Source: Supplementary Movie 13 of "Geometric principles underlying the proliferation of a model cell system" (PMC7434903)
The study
The authors grow L-forms (wall-less variants that multiply without the FtsZ division machinery) of the bacterium Bacillus subtilis in agarose microfluidic channels, and ask how cell geometry affects growth, chromosome segregation and division.

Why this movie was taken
It follows L-forms whose DNA replication is blocked, confined in narrow channels that run roughly vertically in the frame. Strain 4739 (LR2 ΩamyE::neo hbsU-gfp) was treated with the replication inhibitor HB-EMAu in liquid culture and again in the device. Single panel: bright field (grey) merged with HU-GFP (green), a DNA-binding protein that marks the chromosomal DNA (nucleoid). Nucleoid images in the related figure were saturated to show dim features. The text implies about 3 min between frames; the exact movie interval and channel width are not stated for this file. Time-lapses were generally run at 32 °C. No clock or scale bar is visible in the first and last frames.

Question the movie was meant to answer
Where does the nucleoid lie within a confined cell, and does its position relative to the two cell ends change over time?

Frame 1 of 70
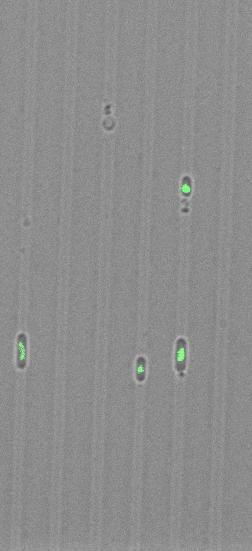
These are wall-less *Bacillus subtilis* L-forms, bounded only by a membrane, so the agarose channel takes over the shaping role of the missing wall and holds them as short rods. Free L-forms are known to be irregular in shape and to divide without FtsZ, as excess membrane growth drives shape change and scission. Normally replication supplies sister chromosomes that move apart as the cell elongates. Here HB-EMAu, which inhibits the replicative polymerase PolC, should stop new copies being made while cytoplasm and membrane can still grow. The experiment asks where the unreplicated DNA settles between the two cell ends, without duplication and segregation to distribute it.

Four cells carry HU-GFP-marked DNA, each as a single main mass, consistent with blocked replication, although one frame cannot prove the block or count chromosomes. In the two neighbouring cells of the close-up, the nucleoid is compact and near mid-cell, leaving DNA-free cytoplasm at both ends. The leftmost cell's nucleoid is more extended along its length, while the short upper cell's lies toward one end. Central placement is therefore common but not universal at the start. A pale, round body without HU-GFP signal is probably a dead or lysed cell.

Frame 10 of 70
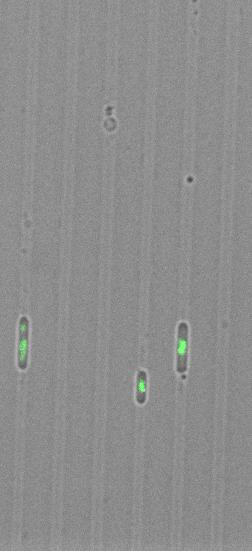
The L-forms keep growing without any clear multiplication of their DNA, so cell length is uncoupling from chromosome content, as expected if HB-EMAu blocks replication. The two longer cells lengthen by roughly half and the short one by about a third, with little change in width because the channel directs the added membrane and cytoplasm along its axis.

The right-hand cell is the most informative: one end barely moves while the other extends, yet its compact nucleoid shifts in that direction and stays near mid-cell, wavering slightly on the way. It therefore does not keep a fixed distance from the stationary end, although proportional stretching of the cell would give the same result. The short cell's nucleoid is less steady. As the whole cell slides along its channel, the DNA slips from near mid-cell to roughly 35–40% of the way from the trailing end, then returns to about 45%. Probably the DNA-free cytoplasm on either side crowds the nucleoid loosely, though these images cannot test that force.

The leftmost cell is an exception: its HU-GFP now forms a main mass plus a small patch toward one end, perhaps an uneven single nucleoid or DNA copied before the block. The upper cell drifted out of view, so its off-centre nucleoid can't be followed.

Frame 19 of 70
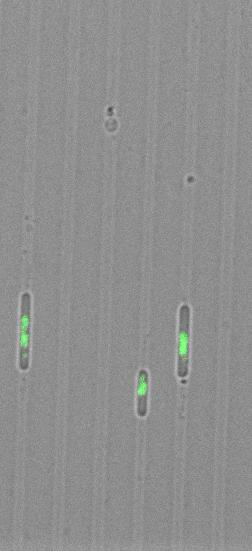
The L-forms grow while their DNA is still not splitting into separating sister nucleoids. Each cell lengthens by about another 40–45% without dividing. Most of the gain is DNA-free cytoplasm at the ends, but the nucleoids spread too: the HU-GFP mass of the right-hand and short cells lengthens by roughly a third to a half. Existing DNA probably loosens into the growing cytoplasm, although the saturated display exaggerates faint edges and cannot give DNA amount.

The leftmost cell now gives the clearest evidence for centring. Its two HU-GFP patches separate briefly, then come back together into one elongated mass. That mass shifts with the advancing end, so DNA-free zones open on both sides. The rejoining favours one flexible nucleoid, or connected DNA, over segregated copies, though it cannot give a chromosome number. A small patch now appears on the opposite side, so the shape is still fluctuating.

The right-hand nucleoid stays close to mid-cell. The short cell's does not: its cell grows mainly from one end, and the DNA slips to just under 40% and then, from midway through the interval, to about a third of the length from the quieter end. If crowding from the cytoplasm centres DNA, that balance is probably loose or slow here; uneven crowding or transient membrane attachment could also explain the lag.

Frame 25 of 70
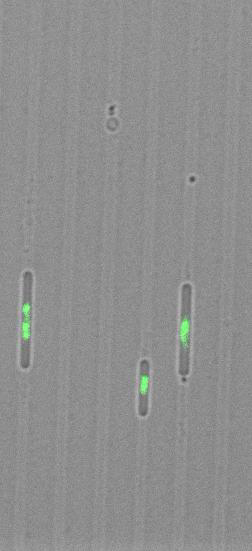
The short cell gives new evidence for centring: its nucleoid, a third of the way along before, now lies about 43% from the nearer end. The shift is gradual. That formerly quiet end now advances, opening a DNA-free cap, while the nucleoid hardly moves along the channel. Uniform expansion of the cell would have preserved the off-centre position, so this favours redistribution of cytoplasm around the DNA. Localised growth or release from an attachment could still explain it, since sliding of the cell obscures which end adds material.

The other two cells lengthen by about a quarter, mostly at one end, and their nucleoids travel roughly half as far as that end, keeping them central. Proportional expansion alone could produce that, so they are weaker evidence for a centring force. The leftmost cell's small outlying HU-GFP patch is gone and its DNA ends as a shorter, lobed mass, supporting a flexible nucleoid over segregating copies. None of the cells divides.

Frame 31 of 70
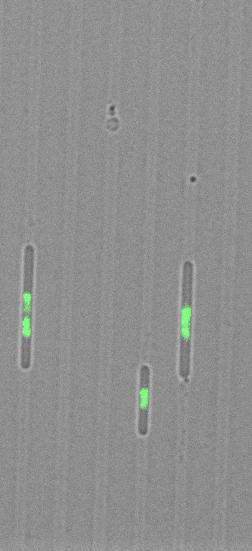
The L-forms keep elongating by about a quarter, with no division and no separating sister nucleoids, and their centring behaviour now diverges. In the short cell, the nucleoid moves from about 44% to 47–48% of the way from the formerly nearer end within the first few frames, then stays near there. Early on that end is nearly still while the DNA moves almost as far as the opposite end, more than proportional stretching predicts. The whole cell then slides abruptly and its nucleoid goes with it, so the DNA follows the cell rather than a fixed place in the channel.

The right-hand nucleoid stays within a few percent of mid-cell, its faint tail drawing into a more even block. The leftmost nucleoid, however, lags behind its advancing end and now sits about 44% from the stationary one. It is still two-lobed with dimmer HU-GFP between. Any balance of crowding is therefore probably slow, perhaps slower for this longer, more extended DNA.

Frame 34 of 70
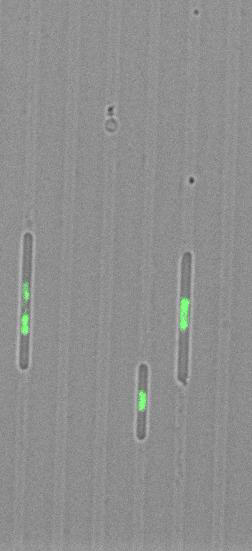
The L-forms elongate by another 9–13% without dividing, and their DNA behaves as a mobile, deformable mass rather than something locked to exact mid-cell. The right-hand nucleoid shows this best. It moves through mid-cell, from about 47% to 53% of the length measured from the lower end, mostly in the first two steps, and then holds. Because the two ends advance in opposite directions, neither whole-cell sliding nor proportional stretching explains that crossing. Any centring is probably a loose balance that lets the DNA wander, perhaps with uneven cytoplasmic flow.

The short cell's nucleoid stays near the middle, about 49% from its upper end.

In the leftmost cell, the two DNA lobes move apart by about a quarter while the cell gains only a tenth. The upper lobe does most of the moving and dims. This reopens the possibility of partly copied DNA, but these lobes rejoined before, and a thin connection may be too dim to show. Together they remain off-centre, about 45% from the stationary end.

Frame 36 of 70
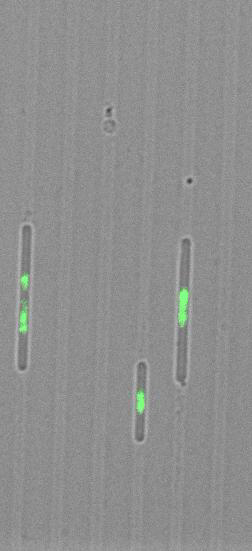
The L-forms still turn growth into length without dividing. The right-hand cell gains about 10% and the other two about 6%, while the total spread of DNA changes little in pattern. The right-hand nucleoid stretches by nearly a fifth along the axis, mostly in the first step, yet remains one mass centred about 53% from the lower end. This is probably decondensation or relaxation into the lengthening cytoplasm; it is no evidence of new DNA, since HU-GFP here shows spread rather than amount. The short cell's nucleoid stays within about a percent of mid-cell.

In the leftmost cell, the upper lobe moves further toward the advancing end, mainly in the second step, while the lower lobe trails faint HU-GFP toward it. The upper lobe is bright and compact again, so its earlier dimming was transient and may reflect focus or changing compaction. The trail suits a stretched, connected nucleoid, but a gap remains, so partly copied, separating DNA is still possible. The pair together now sits about 46–47% from the stationary end, barely closer to centre.

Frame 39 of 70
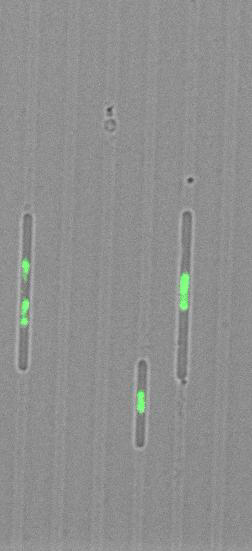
The leftmost L-form now brings its long-lagging DNA back to mid-cell. Measured across both lobes, the DNA moves steadily from about 46% to 50% of the way from the stationary end. Both lobes travel toward the advancing end by about twice what proportional stretching of this cell (about 7–8% longer) predicts, which supports a slow rebalancing, probably by crowding from DNA-free cytoplasm. The lobes also move about a fifth further apart, so a stretched single nucleoid and partly copied DNA both remain possible.

The right-hand cell grows fastest, by about 16%, mostly at its upper end, and begins to constrict. From about frame 37–38 a shallow neck, some 15% narrower than the rest of the cell, appears in the DNA-free cytoplasm beyond the nucleoid and persists at the same place. L-forms lack FtsZ-driven division, so the fluid membrane is probably narrowing by itself as surface outruns volume, though a local obstruction could help. The nucleoid follows the growth and holds at 52–53% without lengthening further, so the earlier stretch was not the start of progressive spreading. In the short cell, about 10% longer, the DNA barely moves while the lower end advances, slipping to about 48% from the upper end, again suggesting that centring lags growth. No cell has separated yet.

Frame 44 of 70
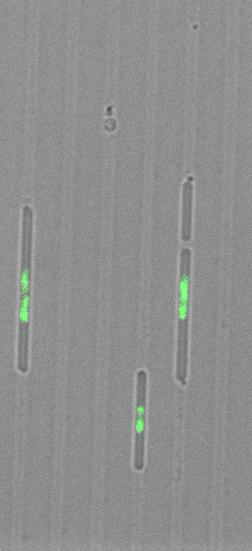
The right-hand L-form now divides without duplicating its DNA, producing an anucleate cell and giving the sharpest centring test so far. The shallow neck stays in place for several frames, then gives way between frames 41 and 42, just beyond the nucleoid and through DNA-free cytoplasm. The same stretch of channel later holds a cell of normal width, so a permanent narrow point does not explain the cut. The smaller, upper daughter has about a third of the length and no visible HU-GFP, so scission needs neither a new chromosome nor DNA on both sides. Excess membrane is probably driving it, as known for L-forms without FtsZ (PMC4510147).

The two daughters spring apart: the upper one runs up against the dark speck in the channel, and the nucleoid is thrown back from the cut in the same step. It then lies only about 29% of the way from the new end. Within two frames it is at 36–37%, because the DNA keeps shifting away from the new end while that end advances the opposite way. Proportional stretching cannot explain this; cytoplasmic crowding could, though recoil plainly contributes.

The leftmost cell's two lobes merge into a shorter mass, favouring connected DNA over segregation, and slip back to about 46%. The short cell's DNA stays at 48–49% but becomes two-lobed, so lobing alone does not show replication.

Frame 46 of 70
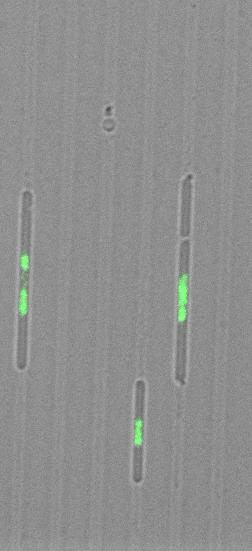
The new nucleoid-bearing daughter ends with its DNA closer to the middle, but mainly because of where the cell grows: the position goes from about 36–37% to 40–41% of the way from the new end, mostly in the first step. The old end barely moves while the new end extends by about 7% of the cell's length, and the nucleoid's centre stays nearly still in the channel while the mass spreads a little. The rapid shift that followed scission has therefore stopped, which suggests that recoil has faded. Growth confined to the new tip is enough to explain the present change, so it adds little to the case for crowding.

The anucleate daughter shows no measurable lengthening while its sister grows, and it slides slightly as the gap narrows, perhaps pushed. The interval is too short to conclude that lack of DNA has stopped its growth.

In the leftmost cell, the lobes move apart again by roughly 40%, with faint HU-GFP between them, and their joint centre reaches about 47–48%. This reversibility fits connected, flexible DNA. The short cell's lobes fuse, and its nucleoid stays central, near 50%, as the cell slides.

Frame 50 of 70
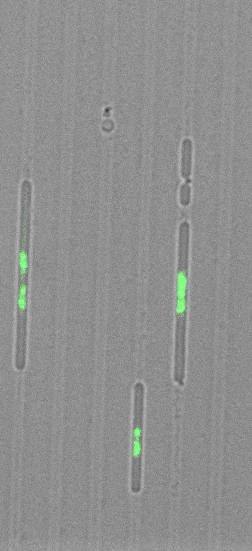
The anucleate daughter now divides again, showing that scission can proceed with no visible DNA anywhere in the cell. It first slides away from its sister, pushing past a dark speck that stays fixed in the channel. One frame after its leading tip passes the speck, it is in two pieces, split there. Their combined length roughly matches the parent's, so this cut needed no measurable growth. The obstruction probably pinched the fluid membrane, making this weaker evidence for scission driven by excess membrane growth.

The nucleoid-bearing sister lengthens by about 12%, almost entirely at its new end. Its slightly shorter nucleoid moves that way but less far, going from about 40% to 44% from the new end. Tip growth as well as crowding could explain this.

The short cell's DNA becomes two-lobed again and drifts past centre to about 54% from the upper end, so centring is loose there too. The leftmost DNA holds near 47–48%, with faint HU-GFP spreading toward the advancing end.

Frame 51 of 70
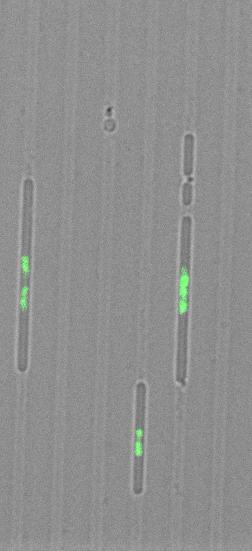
The nucleoid-bearing daughter keeps adding length almost entirely at its new end, by about 4%, and its DNA loosens within that lengthening cytoplasm. Its HU-GFP mass spreads by roughly a tenth, gains a faint fringe facing the new end and breaks into three connected lobes. Its centre barely shifts, holding at 44–45% from that end, so this step adds little evidence for active rebalancing.

The larger anucleate fragment extends by about a tenth, its far tip moving away from the speck, while the smaller fragment stays put at unchanged length. Cytoplasm already made could support some growth without DNA, but one step right after scission could equally be membrane relaxing after the pinch.

In the leftmost cell, the faint HU-GFP toward the advancing end disappears and the lobes stay separate, near 46–47%. That spread was therefore transient, or a focus effect, rather than lasting movement of DNA. The short cell's DNA remains two-lobed, near 54–55%.

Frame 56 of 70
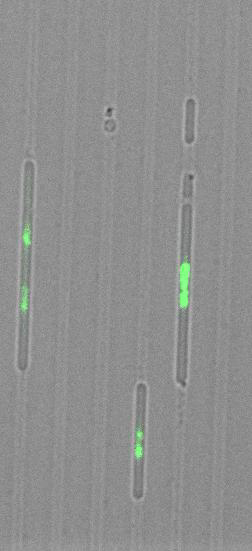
The leftmost L-form now pulls its two DNA lobes much further apart than its growth explains. The gap between their centres nearly doubles while the cell lengthens only about 9%. The upper lobe outruns the advancing end and the lower one stays put, bringing their joint centre from about 46% to 49% of the way from the stationary end. This strengthens the case for two partly or fully copied chromosomes, perhaps made before the block took hold. Faint HU-GFP between the lobes still allows a stretched connection, although similar haze beyond the upper lobe may be unbound HU-GFP.

The right-hand nucleoid's lobes draw together into one long block, still notched, and stay near 44–45% from the new end as the cell grows 6–8%. Proportional expansion could account for that, so recentring has stalled.

The larger anucleate fragment lengthens by about another tenth in the first step, then slides abruptly along the channel and stops extending, so its lengthening after scission was probably relaxation. The smaller one is pushed up against the speck without shortening; its outline blurs there, but its interior is no paler than its sister fragment's, so nothing shows that it leaks. The short cell's DNA drifts slightly back, to 52–53%.

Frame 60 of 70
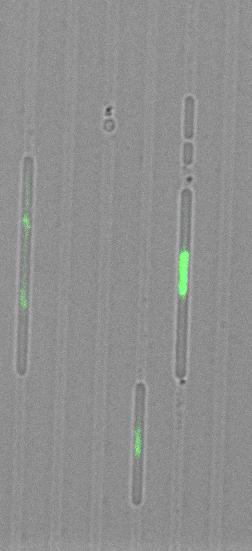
The leftmost L-form keeps pulling its DNA lobes apart: their separation grows by about a quarter while the cell gains only 4%. The upper lobe follows the advancing end and the lower one hardly moves, carrying their joint centre past mid-cell, to about 52% from the stationary end. Sustained separation adds weight to two copied chromosomes, but both lobes have dimmed, so a thinning connection could be missed.

The short cell's lobes fuse within one step, and its DNA returns to about 48–49% from the upper end as the lower end advances. The nucleoid-bearing daughter grows about 5–7% and slides toward its new end, taking its compact DNA along at an unchanged 44%. Its recentring remains stalled.

The smaller anucleate fragment squeezes past the speck uncut, between about frames 56 and 58, and emerges with a sharp outline and unchanged length, so its membrane is intact. The same obstacle split its longer parent, so a pinch alone is probably not enough. Neither fragment grows.

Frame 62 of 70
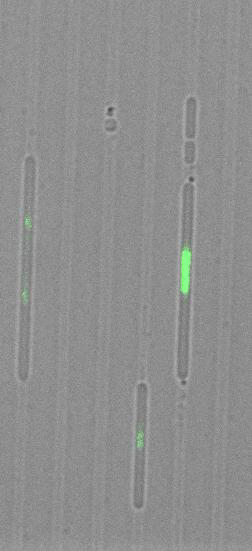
The growing L-forms now outpace their DNA at the lengthening end, again pointing to slow, loose centring. The leftmost cell lengthens by about 2–3% at its formerly quiet end, while the other end hardly moves. Its two DNA lobes stay behind, so their joint centre drifts to about 54% from that newly active end. The lobes also stop separating and come a few percent closer. That weakens steady segregation of two copies, although one pause cannot exclude it.

The short cell behaves similarly: its lower end advances while the visible DNA slips from about 48% to 44–45% from the upper end. HU-GFP roughly halves in both of these cells, but the right-hand daughter's nucleoid stays saturated although all cells lose bright-field contrast. A change of focus therefore cannot easily be the whole cause; a real fall in HU-GFP in these two cells is possible, and clipping could hide a similar fall in the bright one. Their positions are less certain.

The nucleoid-bearing daughter extends by about 3% at its new end, almost reaching the speck. Its nucleoid moves much less than this tip, edging to about 45%. Tip growth alone could explain that. Neither anucleate fragment measurably grows.

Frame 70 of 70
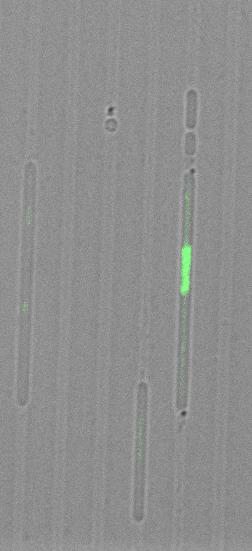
The nucleoid-bearing daughter of the divided cell shows again that growth can outrun centring. Its nucleoid first edges along with the advancing new end. Then, between about frames 67 and 69, the long-quiet old end surges outward, pushing debris ahead of it, probably as an obstruction yields. Part of this is the whole cell sliding back with its DNA, and part is abrupt extension. The cell is now about 21% longer, but its DNA keeps nearly the same length and ends roughly 41% from the new end instead of 45%. Without replication, the gain is nearly all cytoplasm and membrane, with no division.

Faint HU-GFP appears throughout this cell's cytoplasm. Unbound HU exceeding the available DNA sites is a fair explanation, since Supplementary Movie 12 shows a similar haze filling the DNA-free ends and DNA-free daughters of its L-forms. The abrupt onset here may still depend on display scaling.

The other two cells lengthen by 9–11%, but their HU-GFP falls almost to background while this cell stays bright, so their DNA can no longer be placed and it is unclear whether the leftmost lobes are segregating. The anucleate fragments are pushed along without growing, the larger even shortening slightly, and the speck moves too, so it is not fixed. Overall, central placement is recurrent but loose, slow and repeatedly disturbed by one-sided growth.

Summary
Channels shape these wall-less L-forms into rods that grow by adding membrane and cytoplasm along one axis. HB-EMAu should stop DNA replication, so length outruns DNA. If frames are about 3 min apart, the movie spans roughly 3.5 h, during which the leftmost cell lengthens about sevenfold and the short cell nearly sixfold. The right-hand nucleoid spreads about threefold, mostly before it divides, yet large DNA-free ends open. Nucleoids stay near the middle but wander, change between one and two lobes, and lag behind one-sided growth.

The right-hand cell forms a shallow neck by about frame 38 and divides there between frames 41 and 42 (about 2 h), beside its nucleoid, shedding an anucleate daughter. That daughter is split at an obstructing speck between frames 49 and 50. The larger piece lengthens briefly and later shortens slightly; neither shows sustained growth. The nucleoid-bearing daughter partly recentres, then stalls. After frame 51 (about 2.5 h), the leftmost lobes move far apart, so some DNA may have been copied before the block. Late HU-GFP in the leftmost and short cells fades almost to background, too dim to settle this, while the right-hand nucleoid stays saturated.

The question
The nucleoid usually lies around mid-cell, with DNA-free cytoplasm at both ends, and often returns toward the middle after displacement. Positions while clearly visible were mostly 44–55%. The short cell's DNA moved from about one third to 46–48% by frame 31, and the leftmost reached 50% by frame 39. Division is the sharpest test: at frame 42 the DNA was about 29% from the new end, then 36–37% by frame 44, 40% by frame 46 and 44–45% by frame 51. The early shift moved the DNA itself; much of the later change can be explained by growth at the new tip. It never fully recentred, ending near 41% at frame 70.

The movie answers the question partly. Loose central placement and its changes are clear; the mechanism is not, with three followed cells and dim late signal. For contrast, the same strain in Supplementary Movie 4 (regular segregation, 5 min per frame) carries a row of many separate nucleoids along each cell.

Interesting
First, growth slows. The leftmost and short cells lengthen by about 4% per frame up to frame 31, about 2% until frame 51 and only about 1% afterwards. One DNA copy may become limiting for making transcripts and proteins, as in replication-arrested *E. coli* (PMC11666246). The right-hand cell, however, holds about 4% per frame until it divides. The cause is uncertain; channel friction, drug effects or light damage could contribute. Compare untreated cells and cells with different chromosome numbers, and measure protein synthesis.

Second, the right-hand nucleoid expands about threefold from frame 1 to 44, then by only some 10–20% while its cell grows by more than three quarters. This could mark a limit to DNA decompaction once cytoplasm is plentiful. Confidence is moderate, because the display is saturated. Measure unsaturated HU-GFP alongside a DNA dye, and alter crowding osmotically.

Third, the anucleate daughter splits at a speck that its smaller fragment later passes intact. Scission may need both a pinch and sufficient length or excess membrane. Confidence is low from one event. Build channels with defined constrictions, and vary cell length and membrane synthesis.

